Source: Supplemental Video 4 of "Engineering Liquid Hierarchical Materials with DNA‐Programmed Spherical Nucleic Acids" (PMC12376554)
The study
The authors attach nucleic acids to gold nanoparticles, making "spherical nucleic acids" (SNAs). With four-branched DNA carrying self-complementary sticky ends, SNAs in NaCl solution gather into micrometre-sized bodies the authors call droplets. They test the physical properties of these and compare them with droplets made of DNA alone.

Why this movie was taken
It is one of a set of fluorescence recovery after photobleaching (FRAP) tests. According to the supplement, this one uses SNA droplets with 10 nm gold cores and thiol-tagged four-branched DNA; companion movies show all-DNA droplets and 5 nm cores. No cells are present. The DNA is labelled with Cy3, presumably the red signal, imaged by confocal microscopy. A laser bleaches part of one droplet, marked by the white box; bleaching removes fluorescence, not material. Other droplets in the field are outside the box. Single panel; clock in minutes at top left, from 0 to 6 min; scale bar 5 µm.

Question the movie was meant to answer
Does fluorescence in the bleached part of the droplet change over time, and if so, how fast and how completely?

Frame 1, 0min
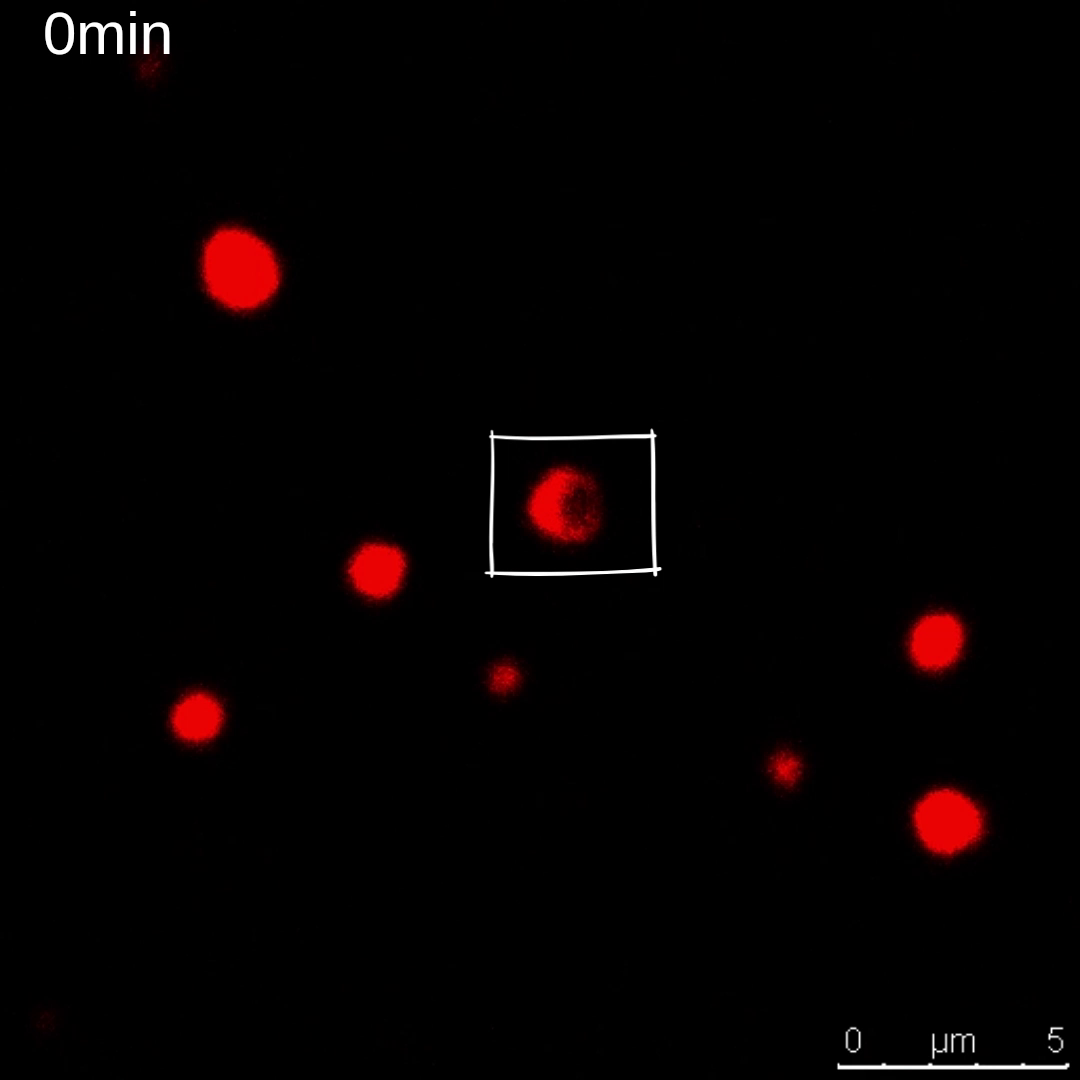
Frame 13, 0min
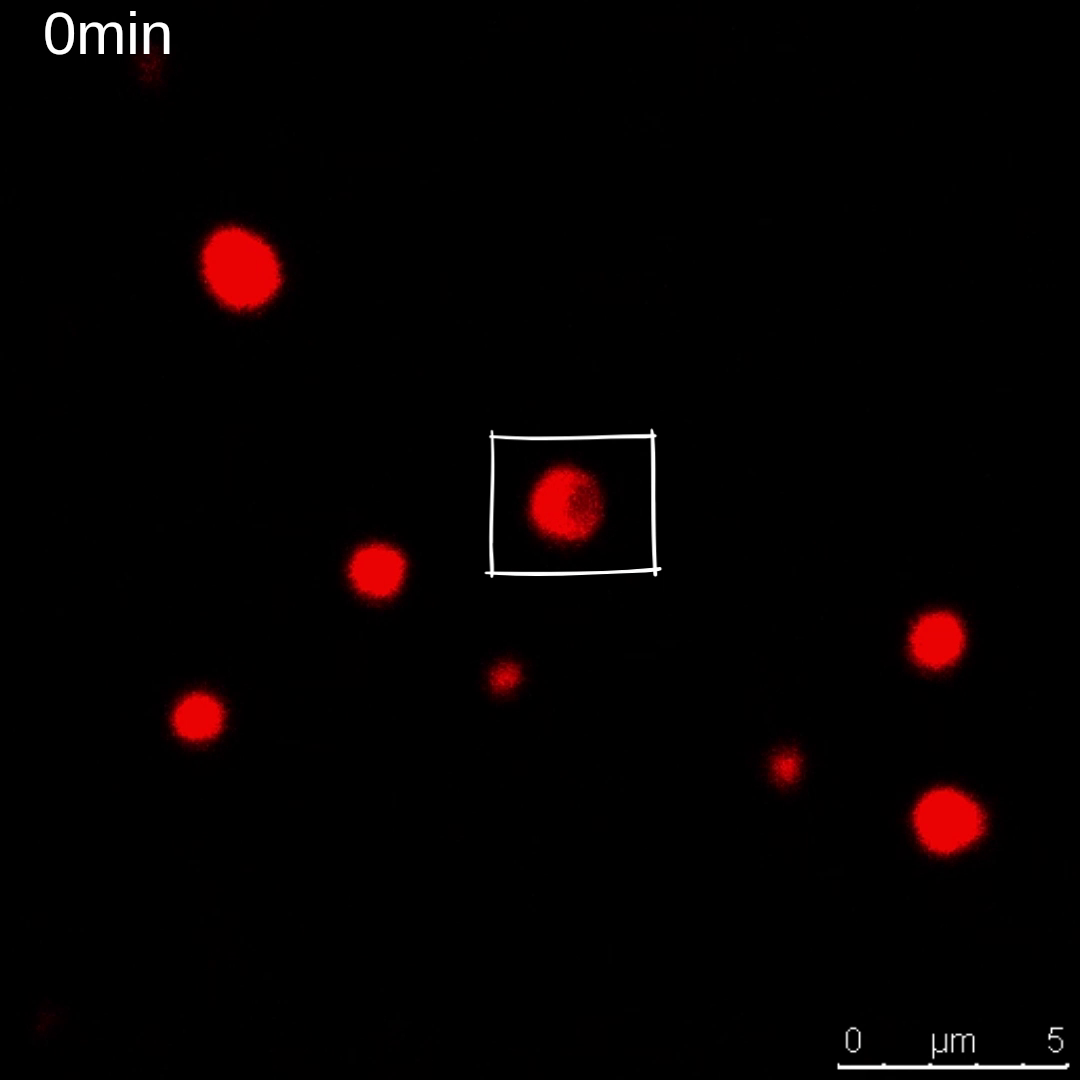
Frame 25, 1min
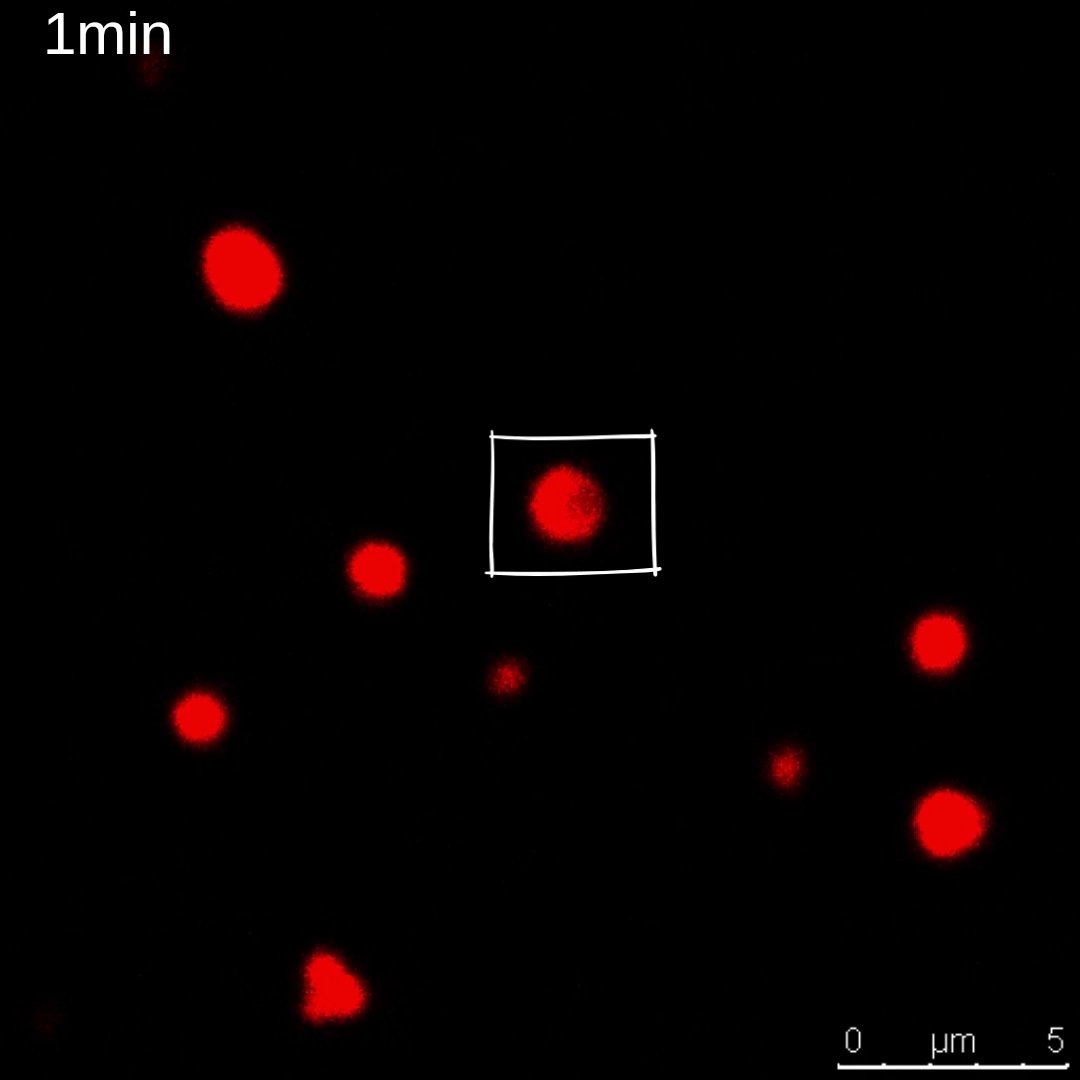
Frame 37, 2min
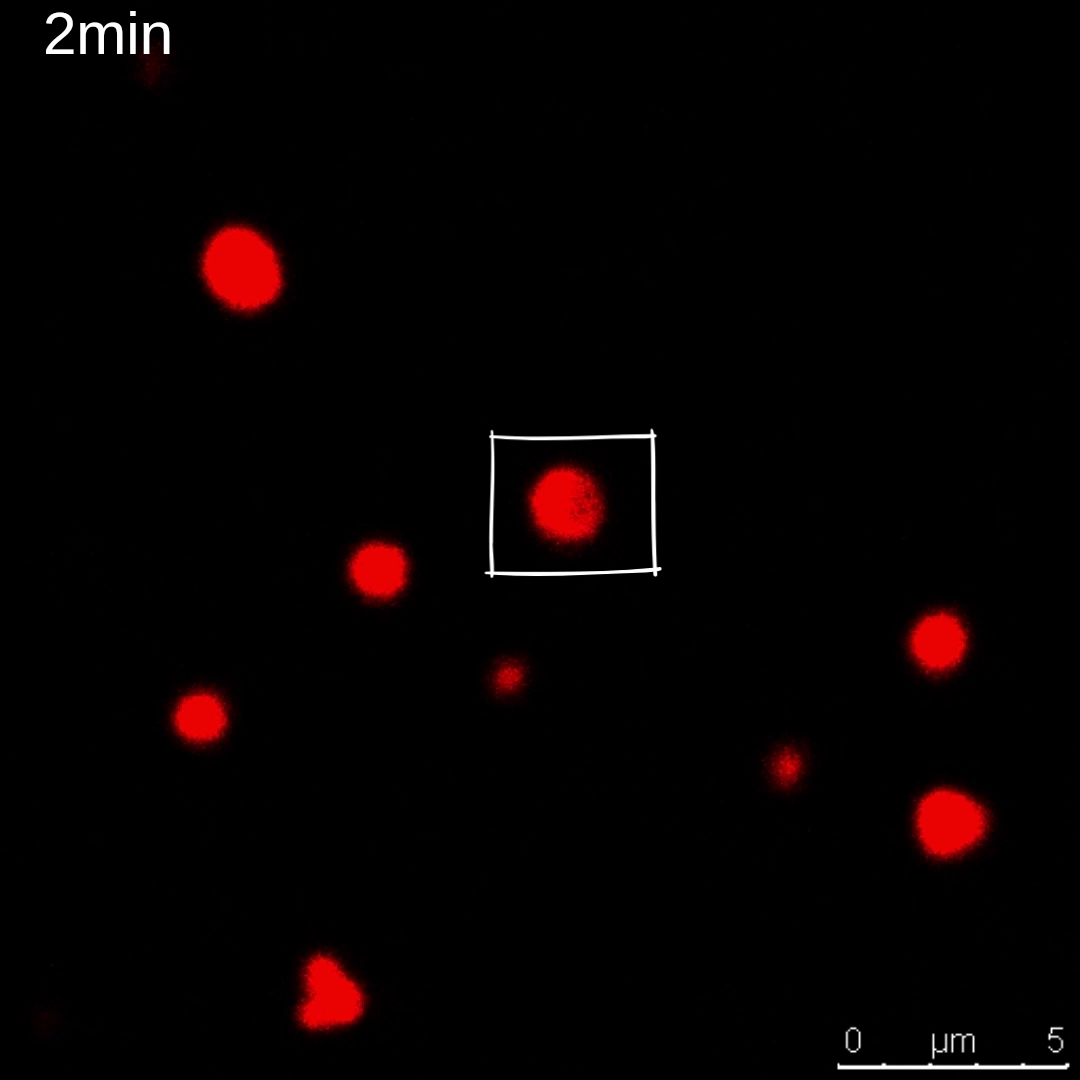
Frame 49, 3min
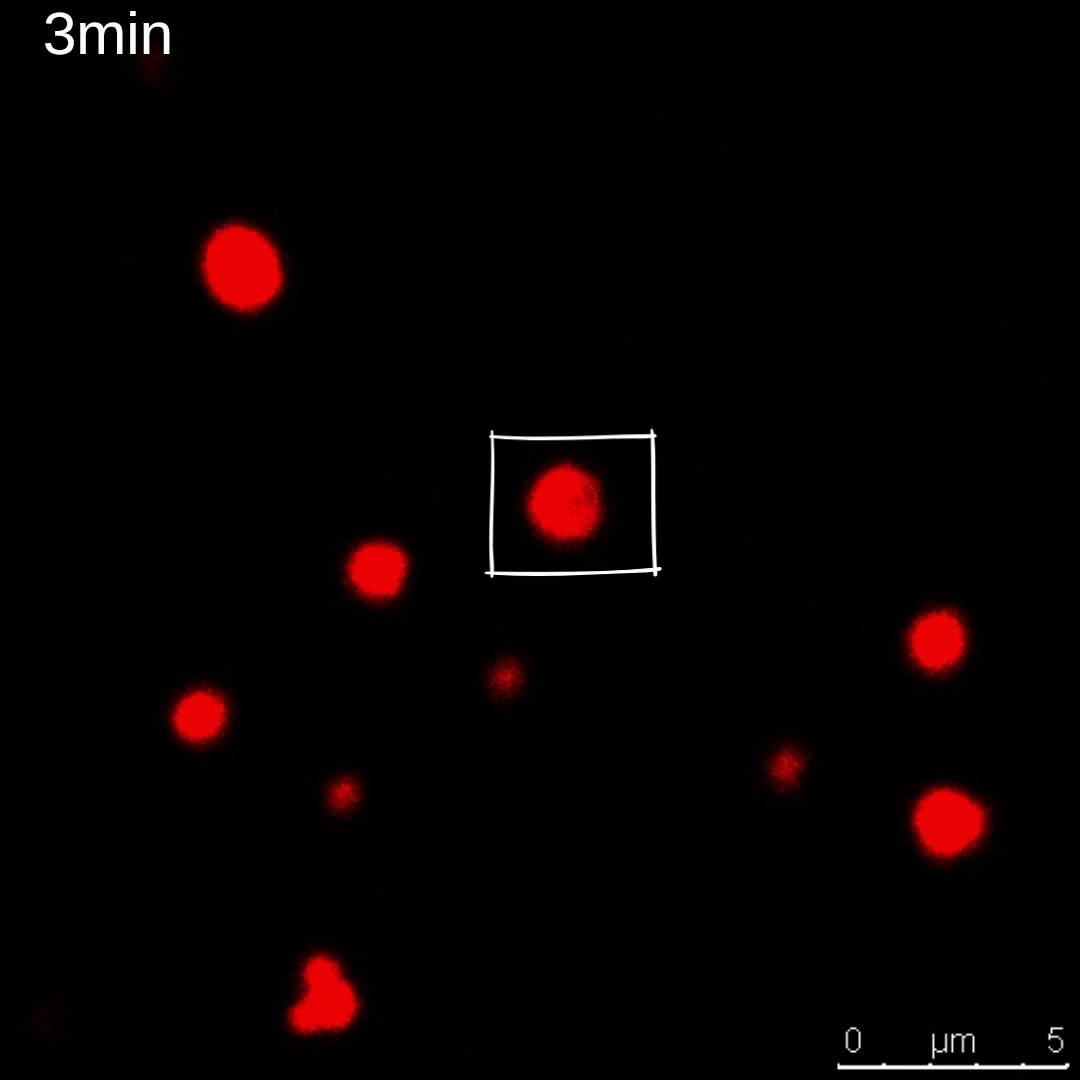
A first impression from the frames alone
Label returns within a minute or two although thiol anchoring should keep each strand on its gold particle; the mobile Cy3 may be unanchored branched DNA. Seen: the dark side regains about half its visible deficit by the second image and about 80% by 2 min, then follows a slow tail with a faint residual band at 6 min. Established: thiol-gold bonds hold strands over minutes under mild conditions, and gold quenches dyes close to its surface. Inference: opening sticky ends alone cannot pass an anchored strand to another particle. Either whole particles move, breaking many links, or the fast signal comes from four-branched DNA that is not on gold but held in the network by its sticky ends. Quenching would favour the second pool, because Cy3 far from gold shines brightest. FRAP could then report a DNA fluid moving through a slower gold scaffold. Diffusion alone in a small droplet also gives a fast start and slow tail, so the curve does not prove two pools.

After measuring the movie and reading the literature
Bleached gold–DNA droplet refills; cause untested
The bleached half of one gold–DNA droplet brightens again within minutes, as the paper already plots, but the images are too overexposed to tell whether loose DNA, whole gold particles or both are moving.

What would decide this was not available: no movie shows gold in a 10 nm droplet, compares washed with unwashed particles, bleaches a whole droplet, or keeps brightness within range. The loose-DNA idea was therefore tested directly in no droplet.

What is seen is solid for one of one 10 nm droplet. Relative to the first image, 51% of the lost signal is back after one interval, 70% after two, 80% after three and 97% after seven, while neighbouring droplets hold steady. The clock label runs out of step with the images, so the first reader's 80% belongs nearer three minutes. Recovery also occurs in the one all-DNA droplet (faster) and the one 5 nm droplet (slower).

The first reader's premise needs correcting. Cy3 is on strand C1 and the thiol on strand C4; the labelled strand is held by base pairing, not by its own bond to gold. That still ties it to the particle over minutes in mild conditions (established knowledge), so the question survives in weaker form.

The curve does not require two populations. Interiors are clipped at the display ceiling. One diffusing pool, clipped likewise, fits every point to under 1% if true brightness is 2.5 times the ceiling; with less hidden brightness, added refill fits to 1-2%. Rim profiles could not fix the hidden brightness, since control droplets scatter from 1.2 to 2.5. The fit shows sufficiency, not that a second pool is absent.

The only evidence about gold comes from one 5 nm droplet. A pale bright-field hole at the bleached spot shrinks from contrast 0.40 to 0.11; the authors read it as gold leaving under heat and being replaced. This argues against a fixed gold scaffold there. One measurement goes the other way: the hole fades more slowly than the dye, 10.8 against 7.3 images, as a fast-dye, slower-gold picture would predict. A hidden brightness of only 1.2 times the ceiling would make the two curves nearly coincide, and more would reverse the order. It supports neither side.

Carry-over of loose DNA is plausible: 200 branched DNAs were offered per particle against a calculated maximum of 22, with two washes. I give loose or freed DNA as the main 10 nm signal about 15%.

Fig. 4d already plots this recovery, with values matching clipped grey levels of this movie; its completeness and diffusion values are best treated as approximate. Figures S23 and S25 could be read only as captions. The result is a real, reported recovery with an open, untested question about its carrier.

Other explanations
A. Loose labelled branched DNA carries much of the fast signal (first reader; about 18%). For: 200 branched DNAs offered per 10 nm particle versus a calculated maximum of 22, two washes; the 5 nm dye recovers faster than the bright-field hole at face value; two-exponential fit has lower residual (0.0002 vs 0.0033). Against: clipped one-pool diffusion fits; 5 nm gold appears to move. The quenching argument is weak: by sequence Cy3 lies on the C1/C2 arm, apparently opposite the thiol-bearing C3/C4 arm (geometry inferred).
B. Refill from solution or out-of-focus material dominates (about 15%). For: with brightness 1.0-1.2 times the ceiling a closed droplet stops at 65-70% while 98% is seen; rim fits on the intact side give 1.2-1.3 in 7 of 8 images. Against: the eighth image gives 2.0, and 4 reference droplets scatter 1.2-2.5, so the rim test cannot decide.
C. Labelled strand C1, which has no thiol, leaves its junction, perhaps after laser heating (about 7%). Base pairing should hold it without heat (established knowledge). Untested.
D. Dye dark-state recovery or cooling after the 20 s full-power bleach (about 5%). Against: rates differ greatly among the 3 compositions, and the dark area shrinks from the intact side.

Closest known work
PMC12376554 (source; opened): the same recovery, attributed to liquid-like SNAs; nothing observational is left as new. PMC13645380 (opened, passages): nearest for the two-pool idea; theory of two mobility species with double-exponential recovery and FRAP on DNA nanostars; no gold, mainly whole-droplet exchange. PMC8580480 (opened, passages): spatial fitting separates internal diffusion from outside exchange; protein/polymer droplets. PMC10044877 (opened, passages): FRAP and fusion of DNA droplets; no gold. Searches found no other FRAP study of gold SNA droplets. Left as new: only an untested question about which component carries the label, plus the clipping caveat.

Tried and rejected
Two-exponential fit as proof of two pools: better than one exponential (rss 0.0002 vs 0.0033 patch; 0.0016 vs 0.0024 core), but clipped one-pool diffusion fits too. Dye/bright-field correlation r = 0.96: not used, since any two monotonic curves correlate; decay constants compared instead, and they differ. Rim-profile brightness: too variable. Rise in total fluorescence (604k to 986k; brighter references rose about 5-9%): not proof of uptake because the intact half is clipped. An earlier draft argued that 5 nm D falls 40-fold while fusion slows 5-fold, favouring whole particles; dropped, because surface tension is unknown and D comes from clipped data. First bright-field centring failed (replaced by). Two simulation runs failed.

